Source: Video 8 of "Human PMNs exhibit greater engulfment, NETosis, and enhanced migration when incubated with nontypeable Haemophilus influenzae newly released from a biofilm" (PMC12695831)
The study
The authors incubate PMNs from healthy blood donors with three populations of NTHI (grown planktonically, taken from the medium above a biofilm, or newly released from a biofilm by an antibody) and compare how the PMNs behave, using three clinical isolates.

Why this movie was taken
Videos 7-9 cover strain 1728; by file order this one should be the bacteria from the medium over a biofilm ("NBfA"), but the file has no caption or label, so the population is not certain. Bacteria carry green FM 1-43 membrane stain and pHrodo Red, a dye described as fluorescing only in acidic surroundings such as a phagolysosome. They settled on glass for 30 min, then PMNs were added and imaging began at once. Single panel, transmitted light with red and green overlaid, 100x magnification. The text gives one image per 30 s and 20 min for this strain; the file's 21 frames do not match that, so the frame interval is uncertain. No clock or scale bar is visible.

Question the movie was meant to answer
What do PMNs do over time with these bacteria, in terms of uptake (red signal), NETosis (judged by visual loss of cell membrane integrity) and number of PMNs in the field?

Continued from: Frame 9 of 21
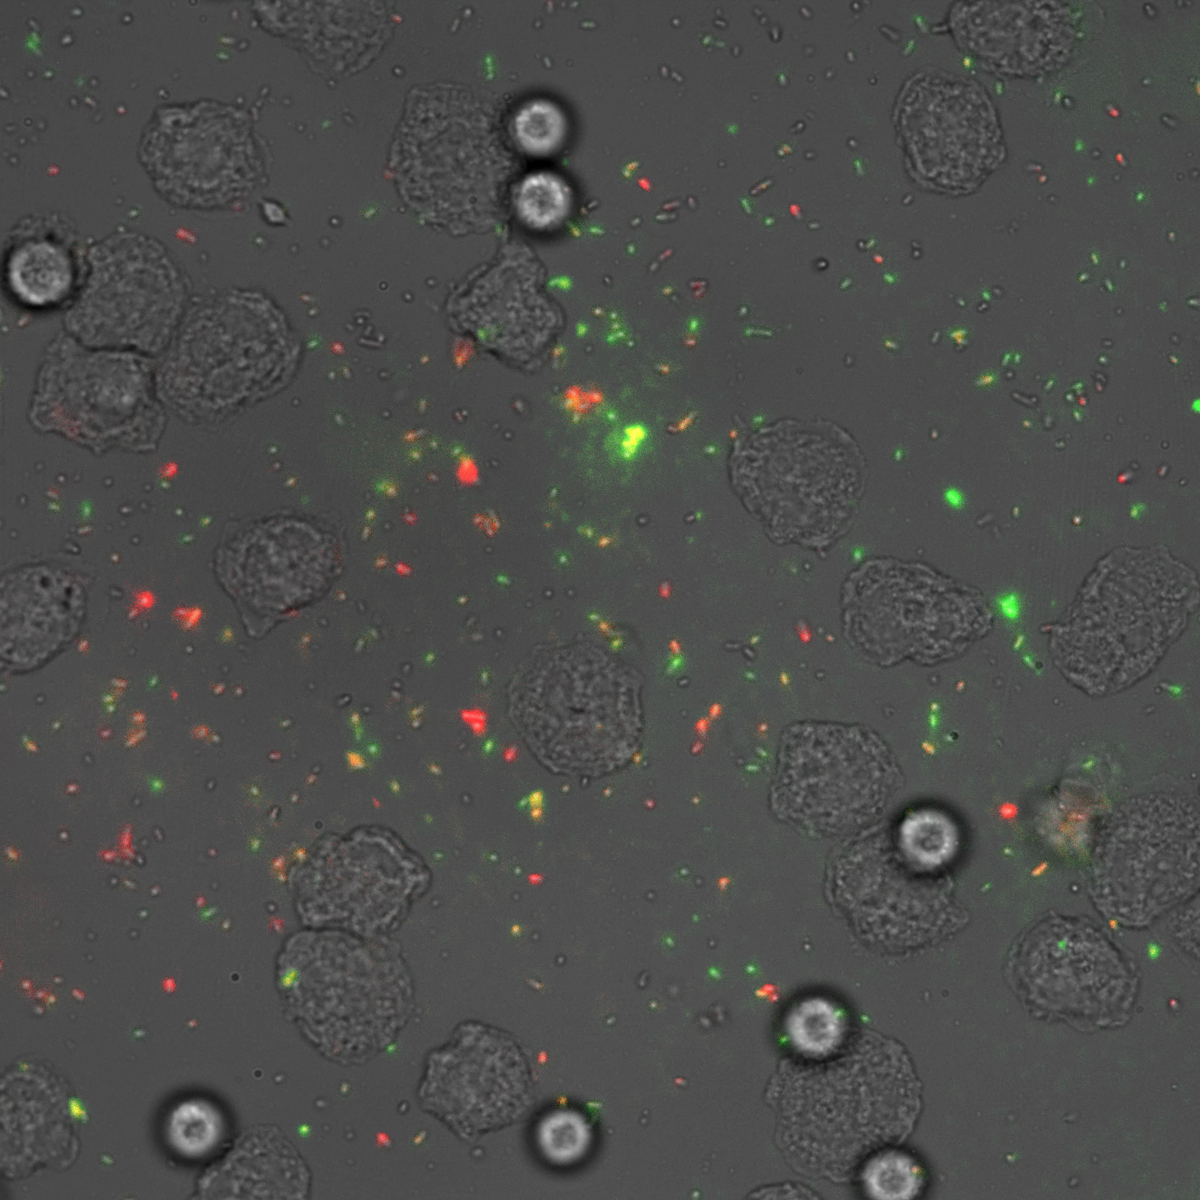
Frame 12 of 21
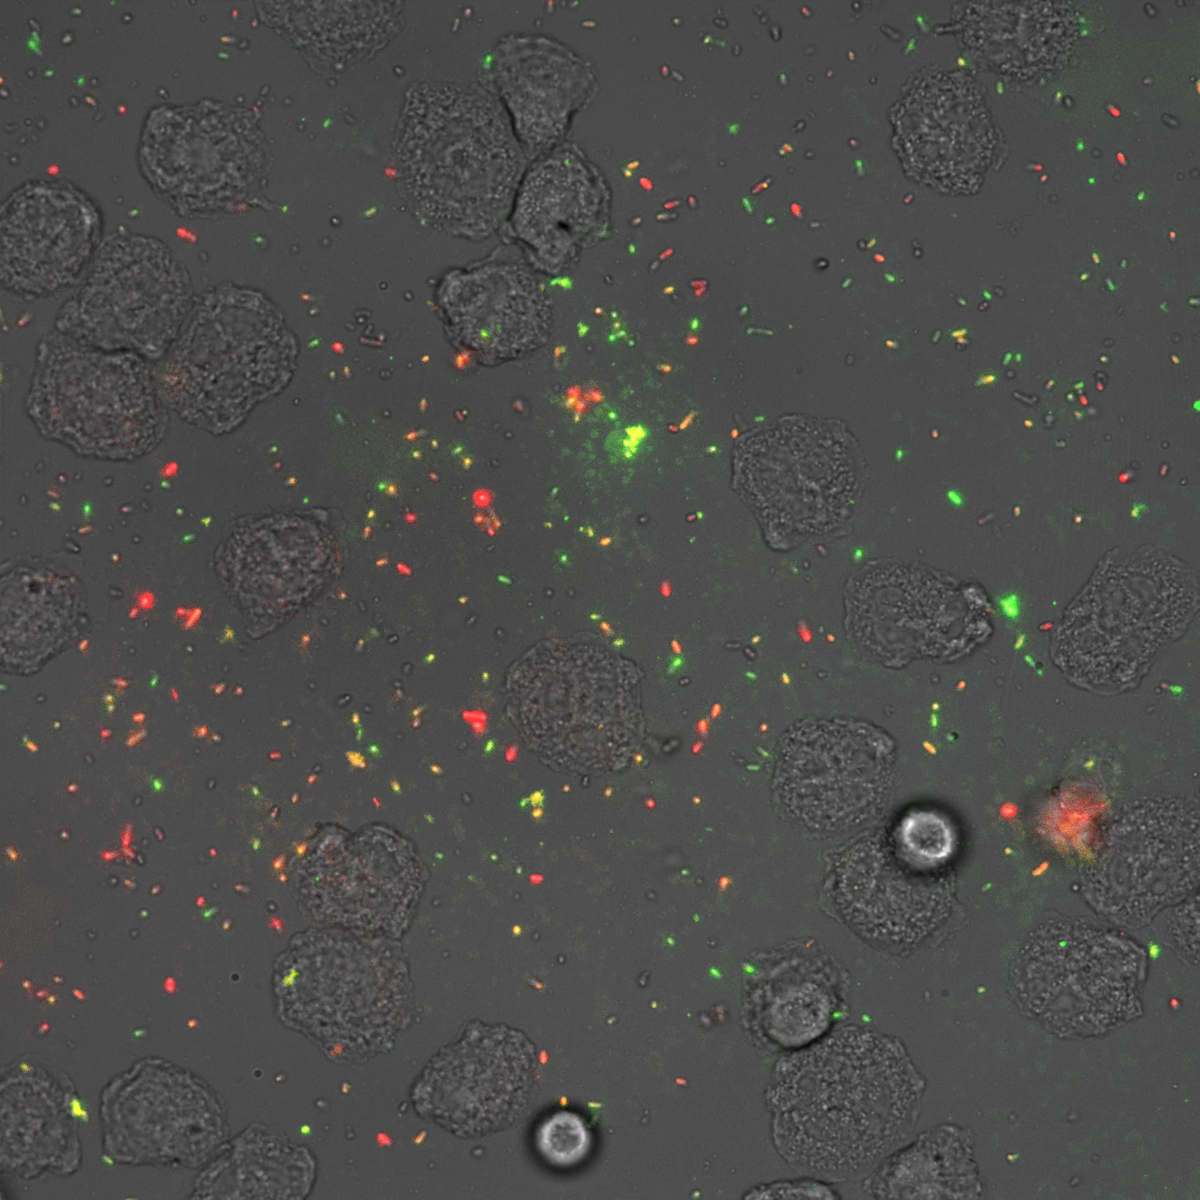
Landing has nearly stopped, and the neutrophils already present are completing their spreading: the count holds near 35, no clear newcomers appear, and of eight round, refractile cells only two remain fully round. The upper pair pushes out wedge-shaped lobes that press against their neighbours, so contact probably shapes their outlines.

The lower neutrophil gives the best view of bacteria being met. It stays round beside a pHrodo-positive clump, extends a veil up to it, and one frame later the clump is gone, leaving at most a faint spot near the veil's edge. The lamella may have engulfed it into a phagosome not yet acidic, but sweeping it aside or breaking it up fits too. The triangular neutrophil folds its tip into a ruffle facing the FM 1-43 clump, which remains outside.

pHrodo climbs steadily and diffusely through the pale, two-lobed body, while several free bacteria also gain signal. Dye binding to a damaged cell is therefore as likely as acidification. Spread cells keep continuous margins, so NETosis is not shown.

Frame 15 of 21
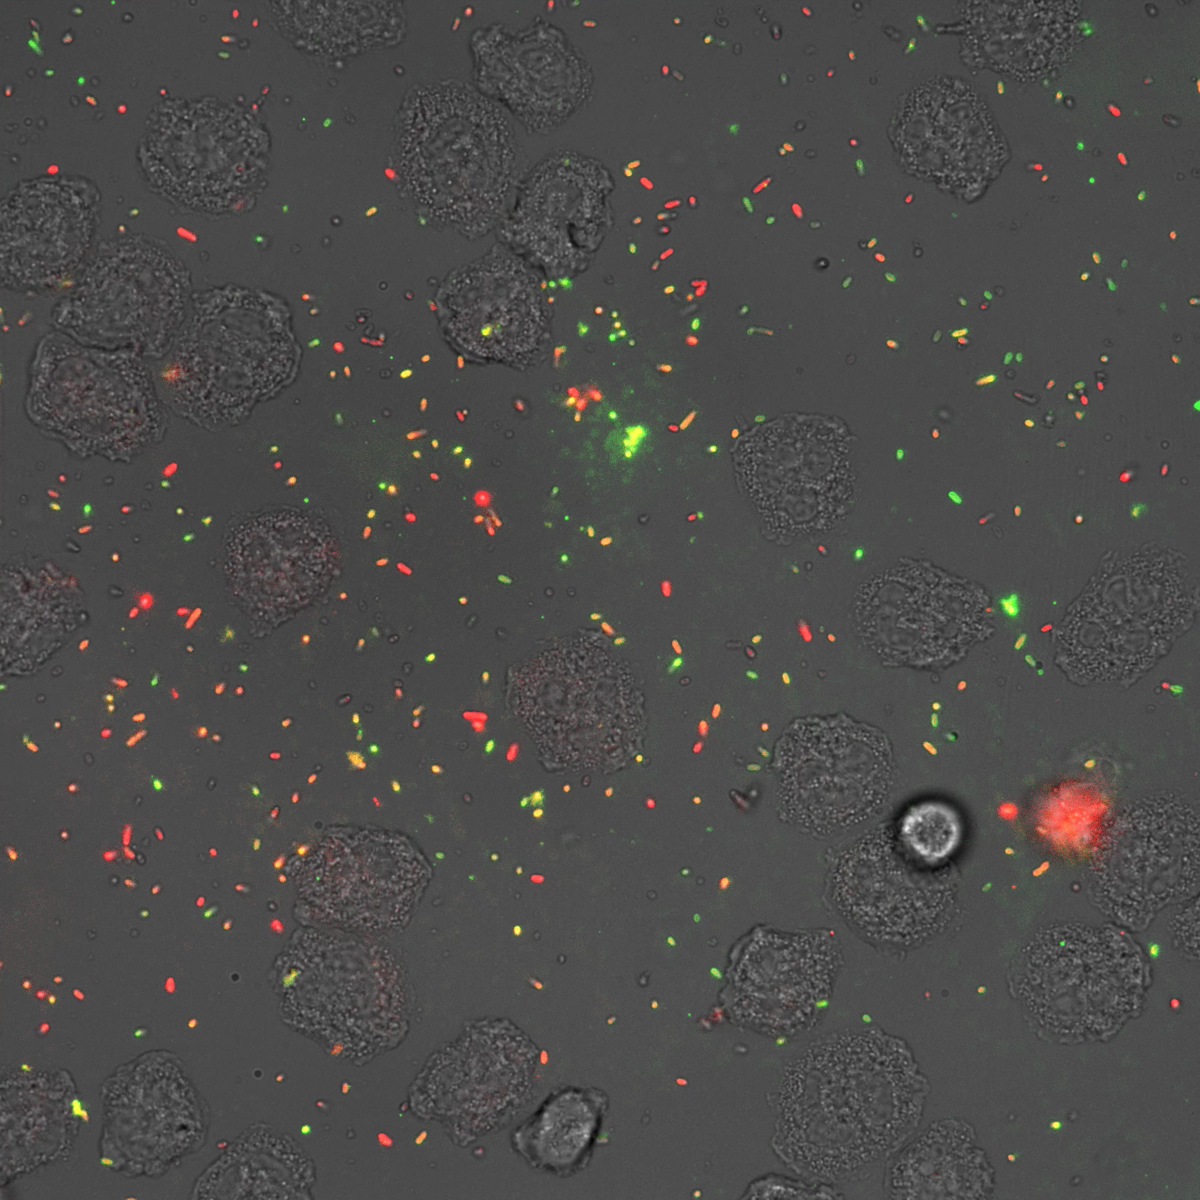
The neutrophil layer is now nearly fully spread, and activity is shifting from landing to remodelling cell edges. The count holds near 35 without clear newcomers. The compact cell inside a veil flattens in one frame, then turns angular and ruffled. The lower round cell loses its refractility only at the end of the interval. One neutrophil stays round while overlapping a spread neighbour. It has been round since it landed in frame 4, when that neighbour was also round; the neighbour then spread partly under it, which may limit its grip on the glass, or it may simply respond poorly.

The once-triangular cell withdraws its ruffle from the FM 1-43 clump without taking it up, which weakens the chemotaxis guess. In the upper group, most of the pHrodo-positive clump at one cell's edge disappears in one frame, leaving a single rod: another possible uptake, though displacement fits too. Bacteria that this cell spread over stay fixed as its edges shift, so they probably lie beneath it. Faint pHrodo specks show in several spread cells, perhaps early acidifying phagosomes or bound dye.

pHrodo rises steeply throughout the pale body, and the isolated round particle beside it also brightens. Without visible engulfment, continued dye entry into a damaged cell remains likely. No spread cell has visibly lost its margin.

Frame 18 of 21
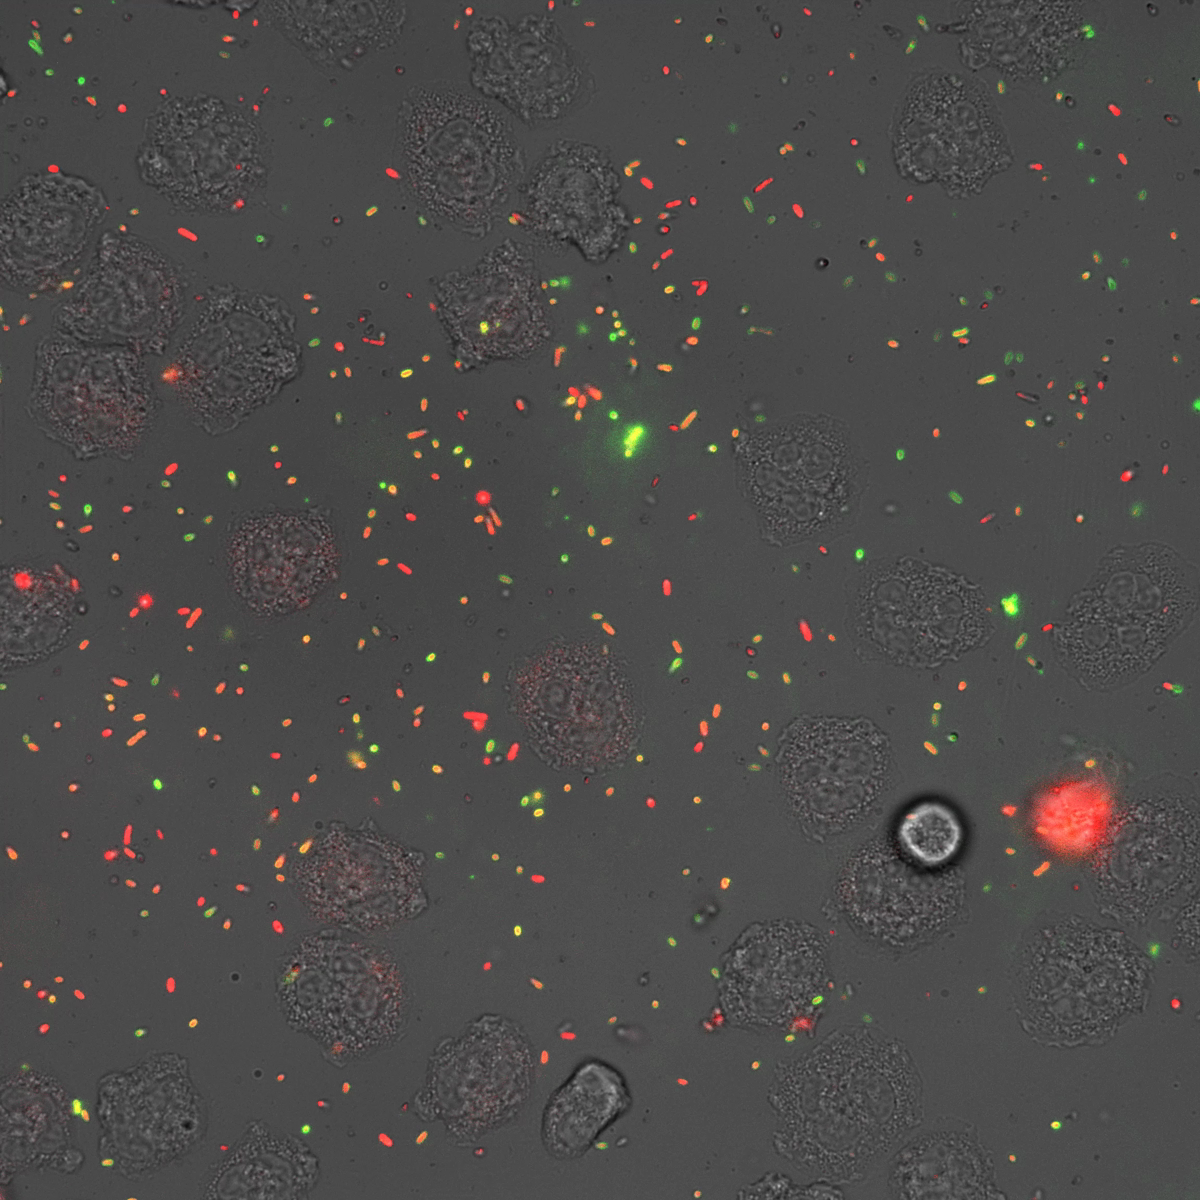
The neutrophils have stopped accumulating (still about 35) and are now reworking their edges, while pHrodo signal builds inside several of them. In the upper group, two cells draw in smooth lobes and become compact, with jagged, ruffled margins, probably as actomyosin contraction and local actin bursts replace even spreading. The lower refractile cell turns angular and then bean-shaped, so it is elongating rather than flattening as its neighbours did.

Beside it, a spread neutrophil shows faint pHrodo specks near one edge, which a frame later give way to a compact patch at the ruffled margin; bacteria caught at the edge or an acidifying phagosome would fit. The leftmost neutrophil gains a bright, round focus within two frames. It resembles the round pHrodo-positive particles lying free on the glass, so it may have settled there rather than acidified inside. The neutrophil that stayed round now carries a pHrodo-positive rod at its rim, absent until frame 17. Fine pHrodo grains also strengthen in several spread cells; this might be dye accumulating in acidic granules.

pHrodo on free bacteria has levelled off while FM 1-43 fades by about a sixth, so their changing balance now reflects FM 1-43 loss. The pale body brightens further, so signal alone still cannot score uptake. Margins of spread cells stay continuous, giving no sign of NETosis.

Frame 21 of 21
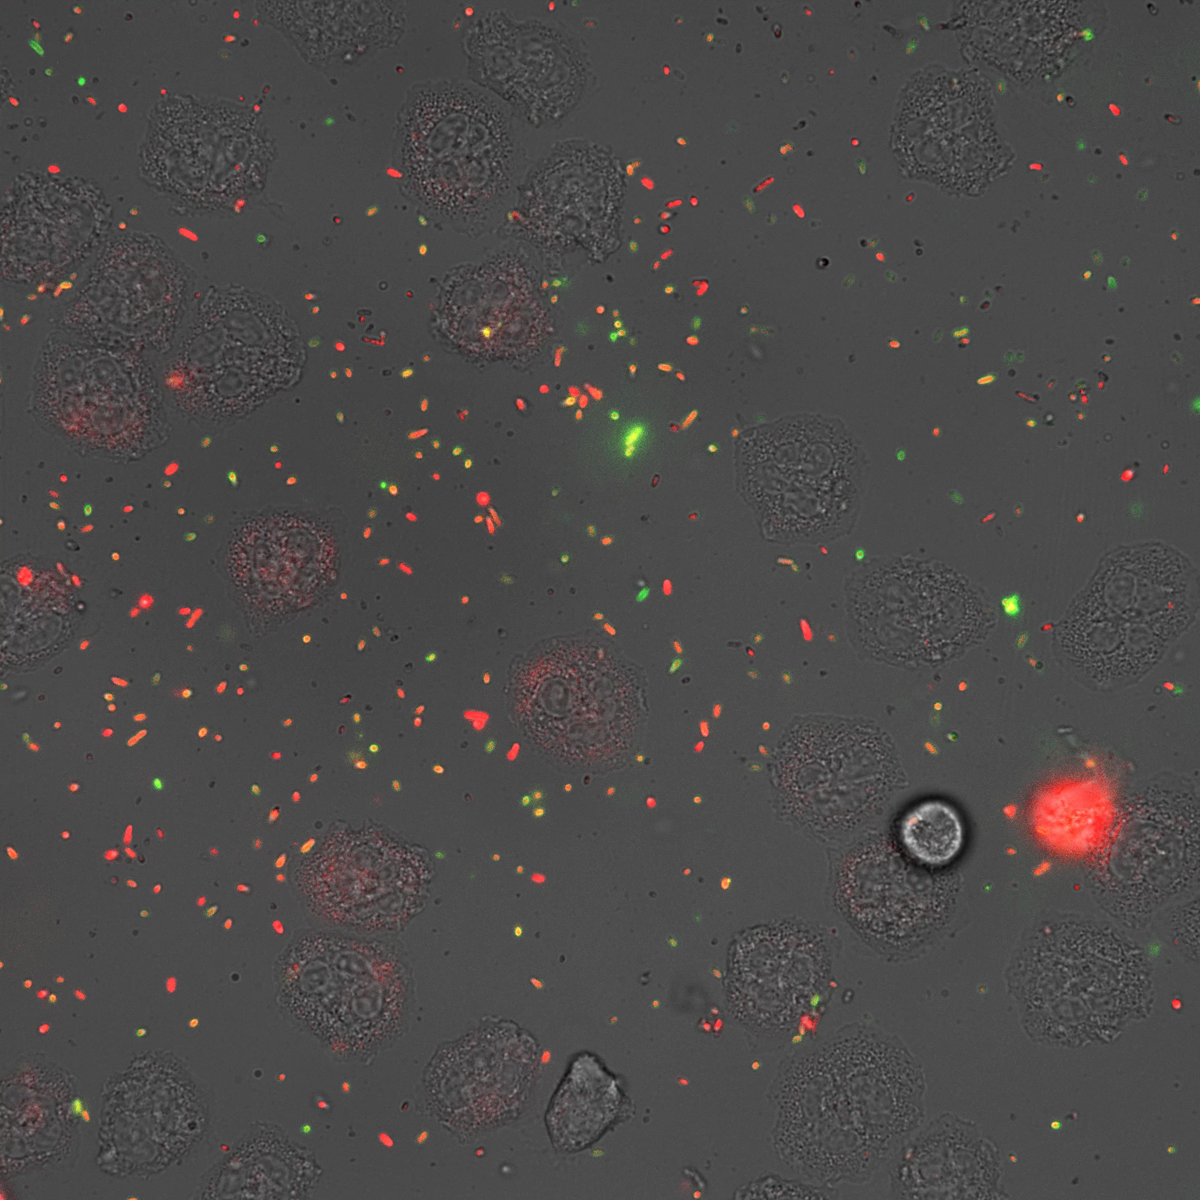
By the end of the movie, the neutrophils have made a stable, adherent layer whose main changes are internal, while most bacteria remain outside them. Several jagged cells in the upper group push out smooth margins again, so their contraction was reversible, not a step toward rupture. The bean-shaped cell becomes angular and pointed. The neutrophil overlapping its neighbour stays round, and the rod at its rim shifts inward while the cell and nearby free particles hold still. This is the clearest bacterium moved by a neutrophil, though it could be riding on the surface.

Fine pHrodo grains strengthen in several spread cells, often concentrated toward one side. They are strong only in the part of the field where pHrodo was heaviest at the start and nearly absent opposite, so local dye supply or uneven illumination matters. Acidic granules accumulating free dye, or engulfed bacterial fragments, could explain them, but few grains resemble whole bacteria. The patch at one neutrophil's ruffled margin stays in place as that margin becomes smoother, which favours attached bacteria over uptake. The leftmost cell's bright focus persists and remains ambiguous.

pHrodo now almost saturates the pale body, while its shape barely changes; it probably was damaged early. The count holds near 35, spread cells keep continuous margins, and NETosis is not shown. Clear phagocytosis therefore remains unproven here.

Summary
Neutrophils settle onto glass carrying NTHI, grip it, and spread, probably through integrin adhesion and actin-driven lamellae. The interval is uncertain: 21 frames would span 10 min at 30 s each, or about 20 min at one per minute.

In frames 1-3, neutrophils land round and refractile. From frame 4 they flatten into broad, granular cells, after a delay that varies from about two frames to more than six. Their spreading brings them over nearby bacteria; they barely crawl. Landing ends around frames 9-12, after which cells contract, ruffle and re-extend their edges while staying attached. One tail-like body was left behind (by frame 9).

Fine pHrodo grains appear in several spread neutrophils by frame 15 and strengthen to frame 21, perhaps in acidic granules or phagosomes. They are strong only on the side of the field where pHrodo was heaviest at the start. Meanwhile, free bacteria shift from FM 1-43 toward pHrodo, and one pale, poorly bounded body fills with pHrodo. Most bacteria remain outside neutrophils.

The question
The movie answers partly. Neutrophil number is clear: about 8 in frame 1, 20 in frame 3 and 35 by frame 9, then stable to frame 21. This reflects settling, with no evidence of directed recruitment.

Uptake is possible but unproven. Clumps lost distinctness beside or beneath neutrophils by frames 9, 12 and 14, and one rod moved inward across the rim of a round neutrophil (frames 17-21), but no engulfment was resolved. Internal grains are weak evidence: in Video 7 (same strain, unlabelled population), neutrophils gain similar grains although few free bacteria there carry pHrodo. pHrodo already marks free bacteria in frame 1, and young neutrophil phagosomes can be alkaline (PMC4401748), so pHrodo can both over- and undercount uptake.

Spread neutrophils keep continuous margins, arguing against widespread NETosis. The pale body (frames 4-21) is the only candidate, but it came into view already poorly bounded and was never seen as an intact neutrophil here; debris or another cell death fits too.

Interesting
1. The pale body is absent in frame 3, blurred in frame 4 and carries diffuse FM 1-43 by frame 5; pHrodo then fills it from about frame 8 until it clips the display, while neighbouring neutrophils show at most grains. It may be a neutrophil that was damaged before it settled, or debris, binding free dye. The filling is certain, its identity is not. A membrane-impermeant DNA dye, citrullinated histone H3 and elastase staining, and neutrophils given free dye without bacteria would help separate these.

2. Free bacteria shift toward pHrodo in two steps. Up to about frame 15 pHrodo rises more than FM 1-43 as the field sharpens, after an early dip in pHrodo alone (frames 2-5); later pHrodo is nearly flat while FM 1-43 falls about 40%. FM 1-43 also fades in Videos 7 and 9, so the late step is probably dye loss or bleaching. Acidification or secreted neutrophil products could contribute to the early step, which is a guess. Imaging labelled bacteria without neutrophils, with a pH sensor and a viability dye, would test this.

3. One neutrophil stays round from its landing in frame 4 to frame 21, while nearly all others flatten. A neighbour that was also round at first spread partly beneath it by frame 7. Losing contact with glass may have prevented spreading. This is one cell, so confidence is low; it could simply be unresponsive. Integrin blockade, coated surfaces and counts of many overlapping cells would test it.

